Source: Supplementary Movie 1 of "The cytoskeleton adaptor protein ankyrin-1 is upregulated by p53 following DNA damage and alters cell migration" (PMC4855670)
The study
The authors work with cultured human cells, mainly the non-tumorigenic breast epithelial line MCF10A. They damage DNA with drugs such as etoposide, deplete ANK1 with siRNA, and test effects on the cell cycle, cell death, the actin cytoskeleton and cell movement.

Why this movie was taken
It is one of four movies of scratch-wound assays. MCF10A cells were transfected with control or ANK1 siRNA, treated the next day with DMSO (vehicle) or 25 µM etoposide for 24 h, grown to full confluency and scratched in a line with a 10 µl pipette tip. The caption and frames do not name the condition; it is most likely control siRNA without etoposide, but this is unsure. Single panel, phase contrast, ×5 magnification, no fluorescent marker. Images were taken every 10 min, with wounds monitored for 48 h; the file repeats many frames. No clock or scale bar is visible in the frames supplied.

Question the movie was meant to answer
How do the cells at and behind the wound edges move over time, and how does the width of the gap change, in this condition?

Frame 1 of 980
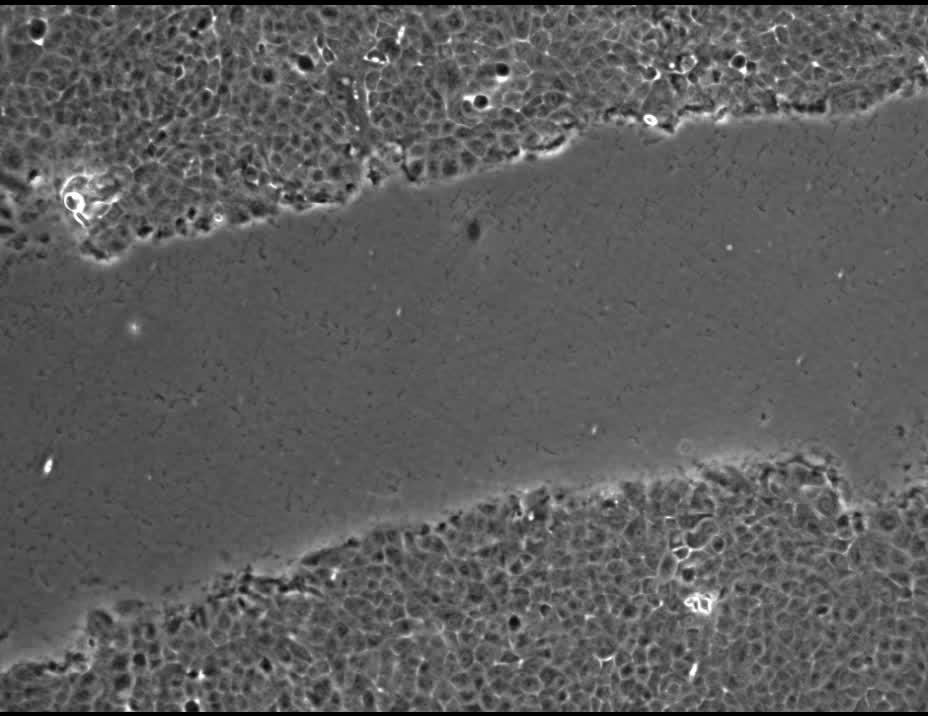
MCF10A breast epithelial cells have formed a confluent sheet, and a pipette tip has just torn a strip out of it, leaving two facing free edges. In such epithelia, loss of neighbours on one side, together with signals from damaged cells, typically leads edge cells to activate Rac and Arp2/3, push out actin-rich lamellipodia and grip the substrate through integrins. E-cadherin junctions pass their pull to the rows behind, so the sheet moves as a collective. Ankyrin-1 links membrane proteins to the spectrin-actin skeleton, so the assay asks whether its loss, or etoposide damage, alters this advance; this movie is probably the untreated control.

Here the cells have not visibly begun to migrate. Behind both margins they are small, polygonal and tightly packed, with no obvious elongation toward the wound. That density would fit a culture without etoposide, but does not prove it. The edge cells look dark, bunched and ragged, without broad lamellipodia, probably because tearing damaged some and the released sheet recoiled. A few bright, rounded bodies are likely dying, dislodged or dividing cells, which phase contrast alone cannot separate. The gap, roughly fifteen to twenty cell diameters wide, holds no spread cells, so closure will have to come mainly from the two sheets.

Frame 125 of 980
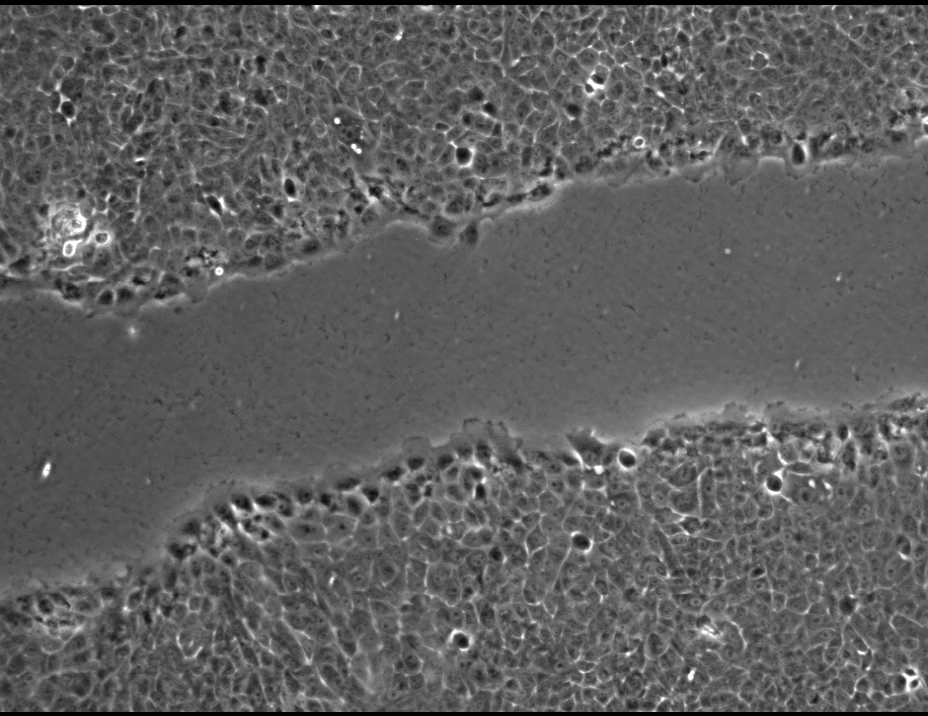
Both sheets have begun to migrate collectively and have closed about a third of the gap in six hours. Neither edge retracts first. The advance begins at once and speeds up, from about two and a half cell diameters of narrowing in the first three hours to nearly four in the next three, as expected while edge cells build protrusions and rows behind are recruited. The margins advance as continuous fronts, so cell junctions are evidently holding. Thin, flat protrusions now fringe the edge cells, most clearly along the lower margin, and fit Rac- and Arp2/3-driven lamellipodia, though actin is not labelled.

The lower sheet moves somewhat further, about four cell diameters against three. Behind its leading rows, cells became elongated toward the wound as a fan, and in both sheets rows some seven cells back already creep wound-ward. This suggests that pull is passing backward through junctions, probably helped by the rear cells' own crawling and by release from crowding.

Division is already under way deep in both sheets: dark cells round up, give way to two adjacent bodies and flatten, mostly within about 40 minutes. That fits a culture without etoposide. These divisions are scattered well behind the edge, so migration explains the early advance.

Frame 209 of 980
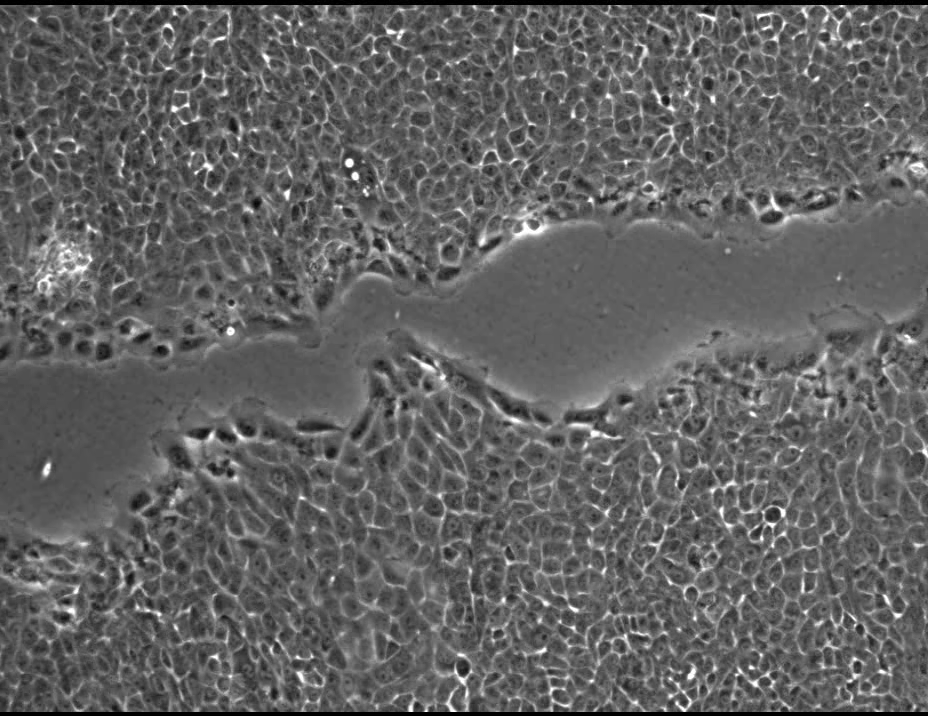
The sheets are still closing the wound collectively and faster than before, but the lower front has become uneven. In about four hours the remaining gap narrows by roughly half. A small bulge already fringed with lamellipodia has grown into a multicellular finger that leans sideways as it advances and now nearly reaches the upper sheet, with no contact yet. Its tip cells spread flat protrusions, and many rows behind them are enlarged and elongated toward the tip, so the followers move with it rather than being left behind.

On the finger's right flank, the margin first advances about two cell diameters, then almost stops at its lowest point for the last two hours, as its protruding cells become thin and stretched along a smooth, concave edge. In other epithelia concave edges carry the strongest actomyosin cable and few lasting lamellipodia, yet they advance fastest (PMC4510701). The stall here therefore argues against a cable pulling this edge forward; stretching by the finger or poor grip are more likely guesses. The upper sheet keeps advancing too, with shallower bays and lobes. No edge cells break away, which suggests junctions are withstanding these uneven forces.

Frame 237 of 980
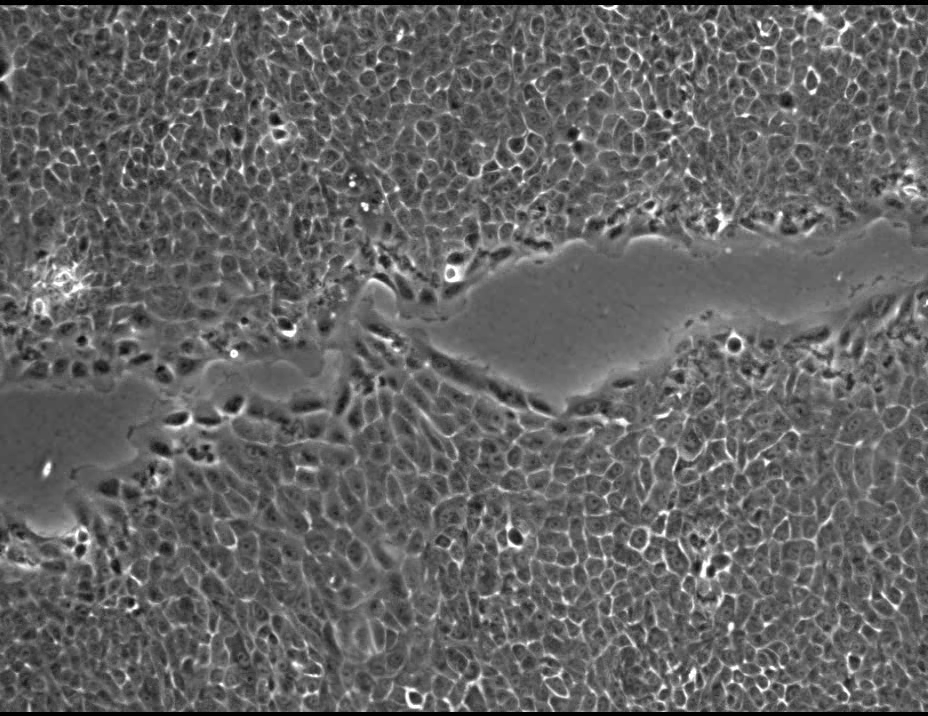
The two sheets have met, turning one continuous gap into separate openings. Over roughly an hour and a half, if the file spans 48 h, thin lamellipodia from the lower sheet's left shoulder overlap those of the upper sheet first. The finger then appears to join a lobe of the upper sheet, trapping a small pocket between the two bridges and another near the finger tip. The cell bodies remain apart, so contact is made by flat protrusions. In epithelia such contacts typically recruit E-cadherin and damp Rac-driven protrusion, but whether stable junctions have formed here cannot be seen.

The concave edge on the finger's right flank still barely moves, so the wide opening beside it narrows mainly through advance of the upper sheet. This fits a tensed edge but does not prove an actomyosin cable.

At the far-left lower margin, one cell rounds up and resolves into two adjacent bodies, and a similar pair appears deep in the upper sheet. These are probable mitoses, suggesting that some cells still cycle, though migration continues to dominate closure.

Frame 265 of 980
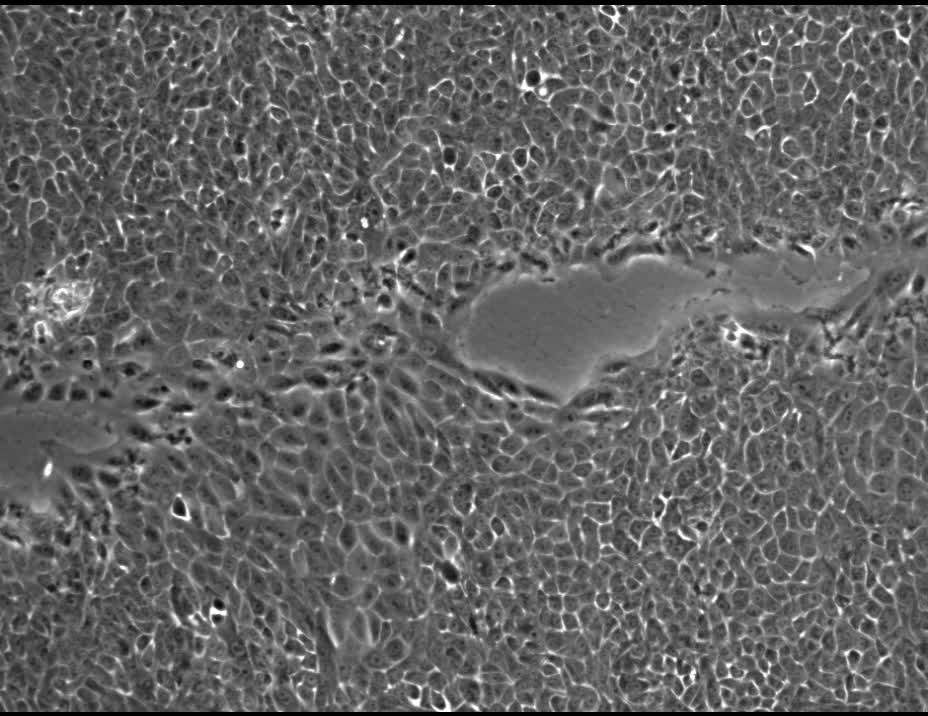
The sheets are now zipping the wound shut, sealing narrow stretches outward from their first contacts. Over roughly 80 minutes, if the file spans 48 h, flat protrusions cover the pocket between the two bridges, then the one near the finger tip. Cell bodies follow, so the former edge rows lie side by side along a seam without obvious overlap. This fits contact inhibition with new E-cadherin junctions, though neither is labelled. Narrow gaps probably close fastest because lamellipodia can span them before the cell bodies arrive.

The left opening shrinks as the upper front descends and the bridge end fills in. To the right, lamellipodia from both sides create a new narrow neck and seal most of the far-right end. The finger's concave flank still barely moves at its apex, leaving the widest opening beside it, as expected of a tensed or poorly protrusive edge.

A rounded cell at the lower right margin becomes two-lobed and then loses its round shape, a probable division, though blebbing death is possible.

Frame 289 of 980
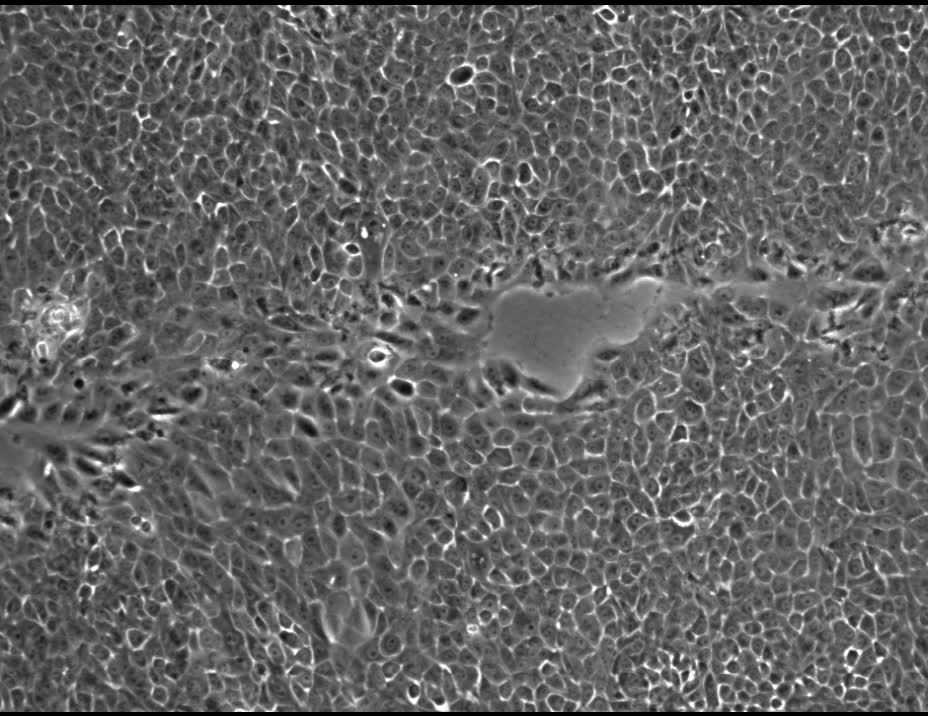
The sheets have reduced the wound to essentially one central opening, having covered most other bare substrate with flat protrusions. Over about 70 minutes, lamellipodia spread across the left opening first, leaving a remnant at the field edge. Facing rows of cell bodies then draw closer, probably pulled by actomyosin contraction behind the gripping lamellae. The narrow right arm closes similarly, although a thin lamellar strip still separates the cell bodies there.

The central opening loses about half its area. The upper front descends, its right end retreats as the arm seals, and broad lamellae extend from the finger side. Protrusion has thus returned along much of the concave flank; only its lowest apex lags, still lined by stretched cells. Local tension or poor grip could explain this, whereas an even purse-string would draw the whole rim inward.

Below the left seam, two cells in turn round up and resolve into paired bodies, probable divisions. A bright rounded cell in the seam could be mitotic or dying.

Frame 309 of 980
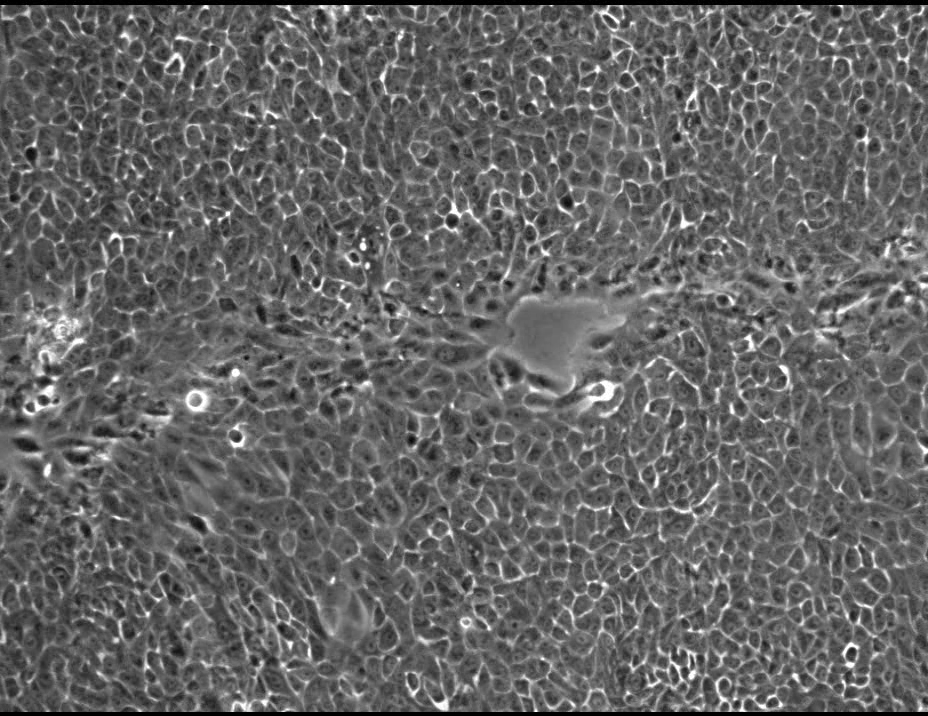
The sheets are sealing the last bare substrate while some cells near the healing seam probably divide. Over about an hour, the central opening loses about 60% of its area. Its right arm fills fastest as facing lamellae meet, its left rim moves in behind cells stretched toward the gap, and the upper front descends slightly. The lowest apex still barely moves, so closure remains uneven, as local protrusion would produce. Along the right arm and far-left remnant, cell bodies move into the lamellar strips, bringing the former edge rows together.

The bright seam cell noted earlier resolves into adjacent bodies and loses its halo, favouring mitosis over death. Just below, another cell rounds up, becomes a pair and flattens again, while others newly round up, including one at the lower rim. In dense MDCK sheets, tension after wounding frees cells held in G2 to divide (PMC7617330), and this may happen here. These probable divisions argue against a complete G2 arrest, fitting an etoposide-free culture without proving it.

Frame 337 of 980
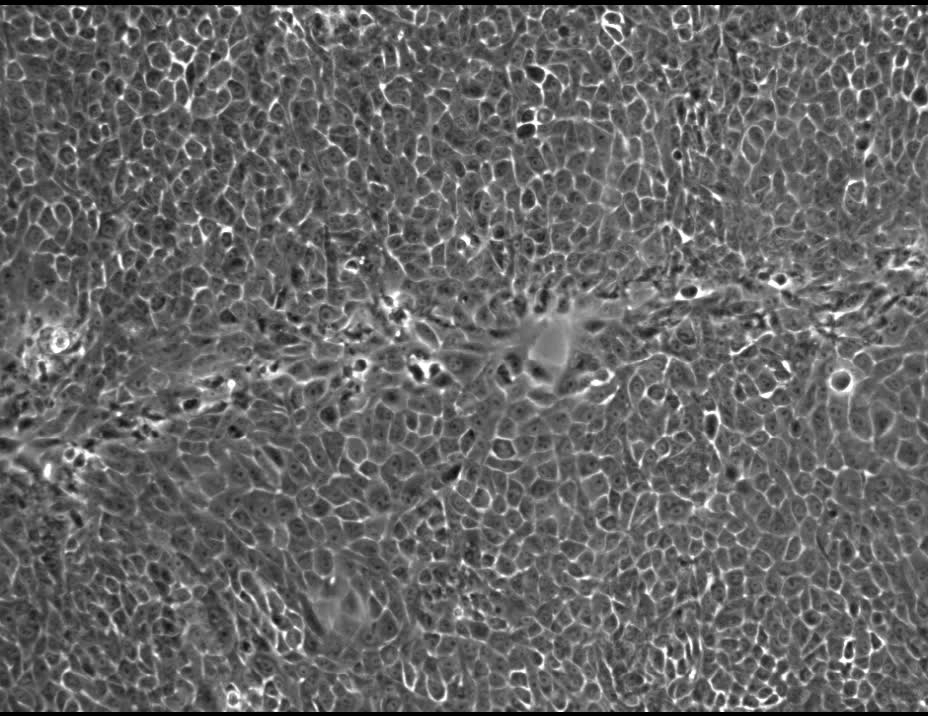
The sheets are close to completing the wound seal, with flat protrusions covering roughly two thirds of the remaining central opening in about 80 minutes. The right arm disappears first, then lamellae spread in from the upper and left rims, where cells point radially into the gap. That orientation fits crawling and traction better than a circumferential purse-string, although actomyosin could still assist. Even the slow lower apex is now being covered as its stretched cells broaden, so whatever restrained it was not permanent. At the far left, cell bodies close over the remnant.

Division is especially clear along the seam. The rounded cell just below it on the left splits into two adjacent bodies, its neighbour follows, and both pairs then lose their halos and flatten, as daughters do when they readhere. Other cells newly round up, including a large one to the right; their fate is unclear. These probable divisions help repopulate the stretched seam, but migration still explains closure.

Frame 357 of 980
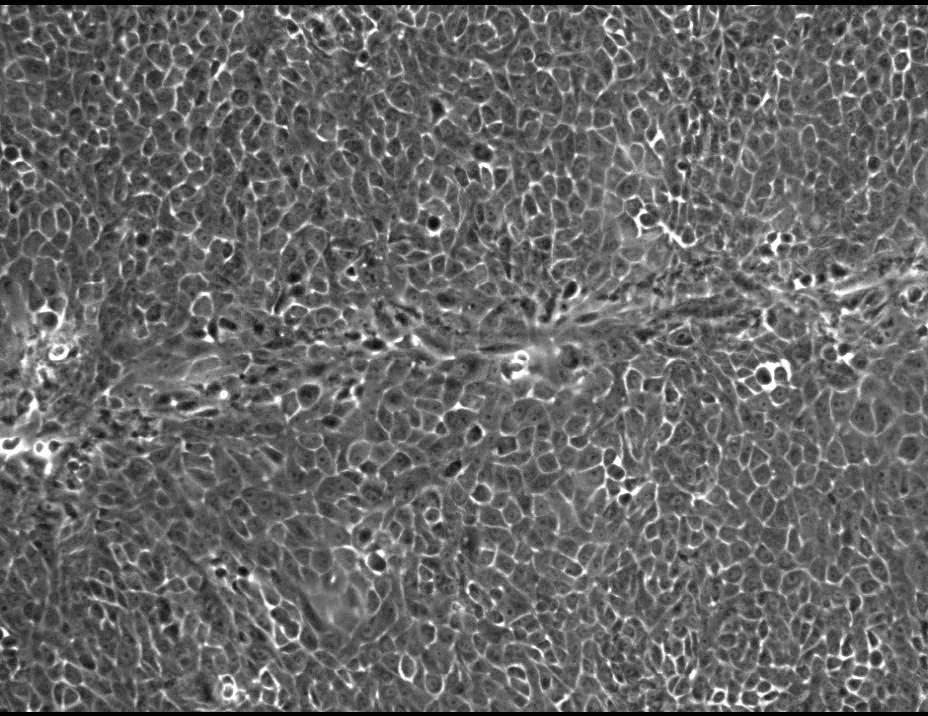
The sheets have now completed the wound seal: flat protrusions cover the last bare substrate over roughly an hour, about 17 hours into the movie if the file spans 48 h. The pale centre shrinks steadily and is then no longer distinguishable, leaving a thin lamellar patch that cell bodies have yet to fill. The cells around it still point inward, consistent with closure by crawling. Along the right arm, the seam cells are long and lie parallel to the seam, probably because opposing sheets now confine them, though junctions are not labelled.

Division continues alongside closure. The large round cell to the right, whose fate was unclear, becomes two-lobed and then flattens, a probable mitosis. Cells below the left seam and beside the old spread patch in the lower sheet also resolve into pairs. A bright doublet appears at the left rim of the former opening, but its fate is open. Bright bodies persisting at the far left could include dying cells.

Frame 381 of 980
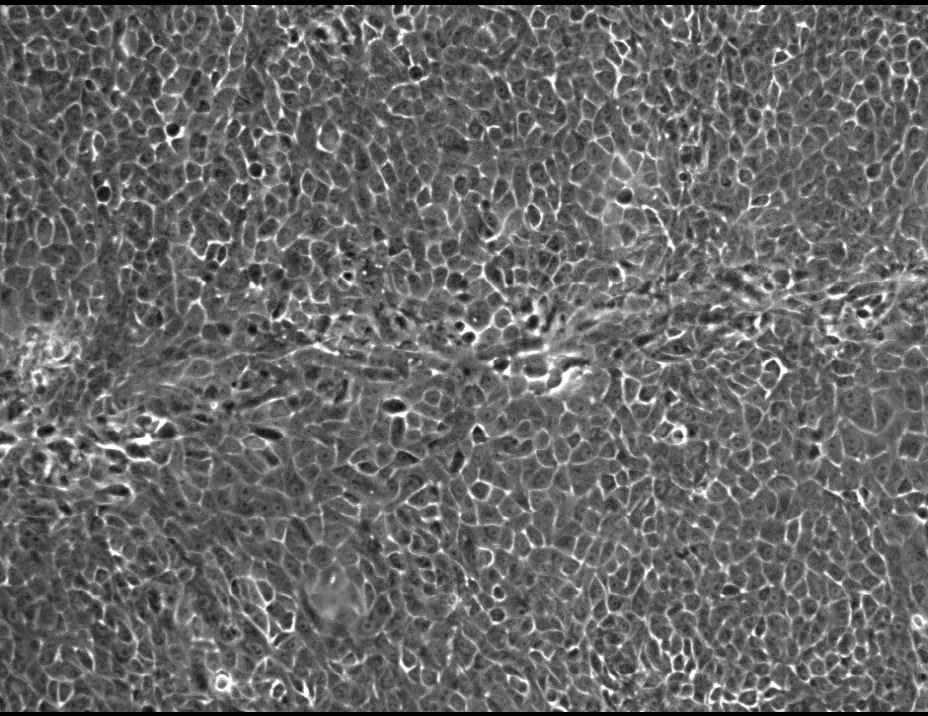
The healed sheet is shifting from covering substrate to filling the seam with cells. Over about 70 minutes, if the file spans 48 h, cell bodies move into the central lamellar patch and occupy most of it, leaving a short bright tract among elongated cells. With no free edge left, crawling and junctional pull probably now even out density rather than drive an advance. The spread patch in the lower sheet also shrinks as neighbours crowd in.

Division adds cells where the sheet was stretched. The doublet at the opening's left rim, whose fate was open, separates into bodies that lose their halo and flatten, favouring mitosis. Below the left seam, a cell rounds up, splits into a pair and flattens; another in the seam follows, and one at the upper rim appears to do the same. Such quick respreading fits daughters readhering rather than death.

At the far left, the bright ringed body loses its halo, so division or detachment are both possible, while one near the lower field edge persists and may be dead.

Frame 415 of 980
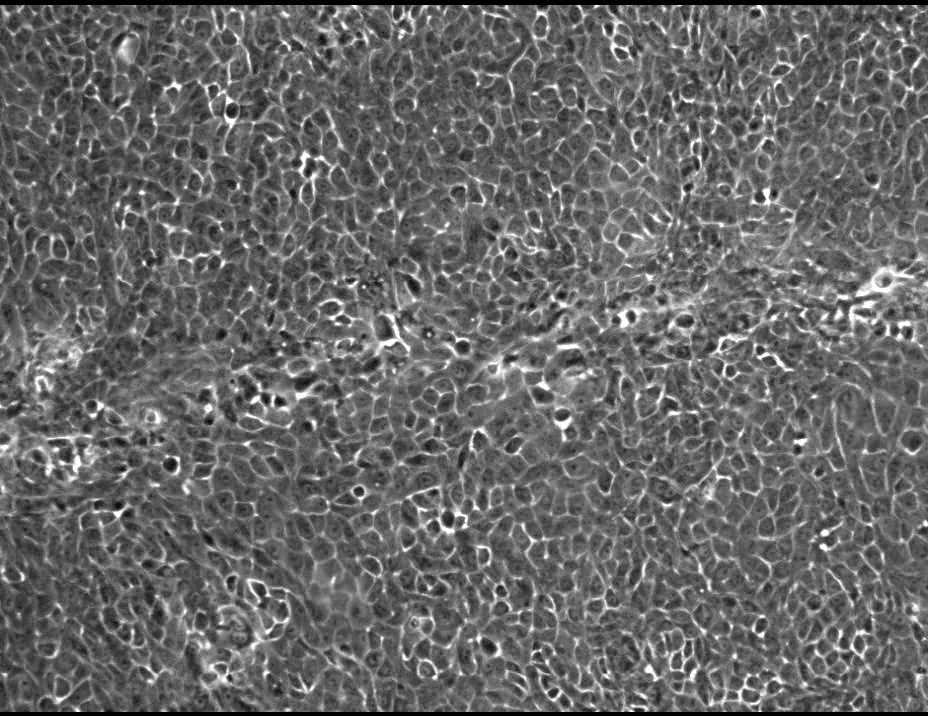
The healed sheet is remodelling its seam into ordinary epithelium, by packing and probably by division. Over about 100 minutes, if the file spans 48 h, cell bodies occupy nearly all of the central bright tract, leaving short bright lines among elongated cells. The seam does not simply quieten: at the centre, far left and right end, cells first become thicker, rounder and strongly haloed, then mostly flatten. Converging rows probably crowd and heap up cells before they respread, with mitotic rounding adding to this; phase contrast cannot apportion the two.

Below the left seam, an elongated dark cell gives way to adjacent round bodies that then flatten, a probable division. A cluster rounds up later in the left seam, and another in the upper sheet; both lose much of their rounding, as respreading daughters would. A bright cell newly rounds up at the right end, fate unknown.

In the lower sheet, junction-like outlines now cross the old spread patch as neighbours fill it. The bright body near the lower field edge is no longer distinct, so death there remains unproven.

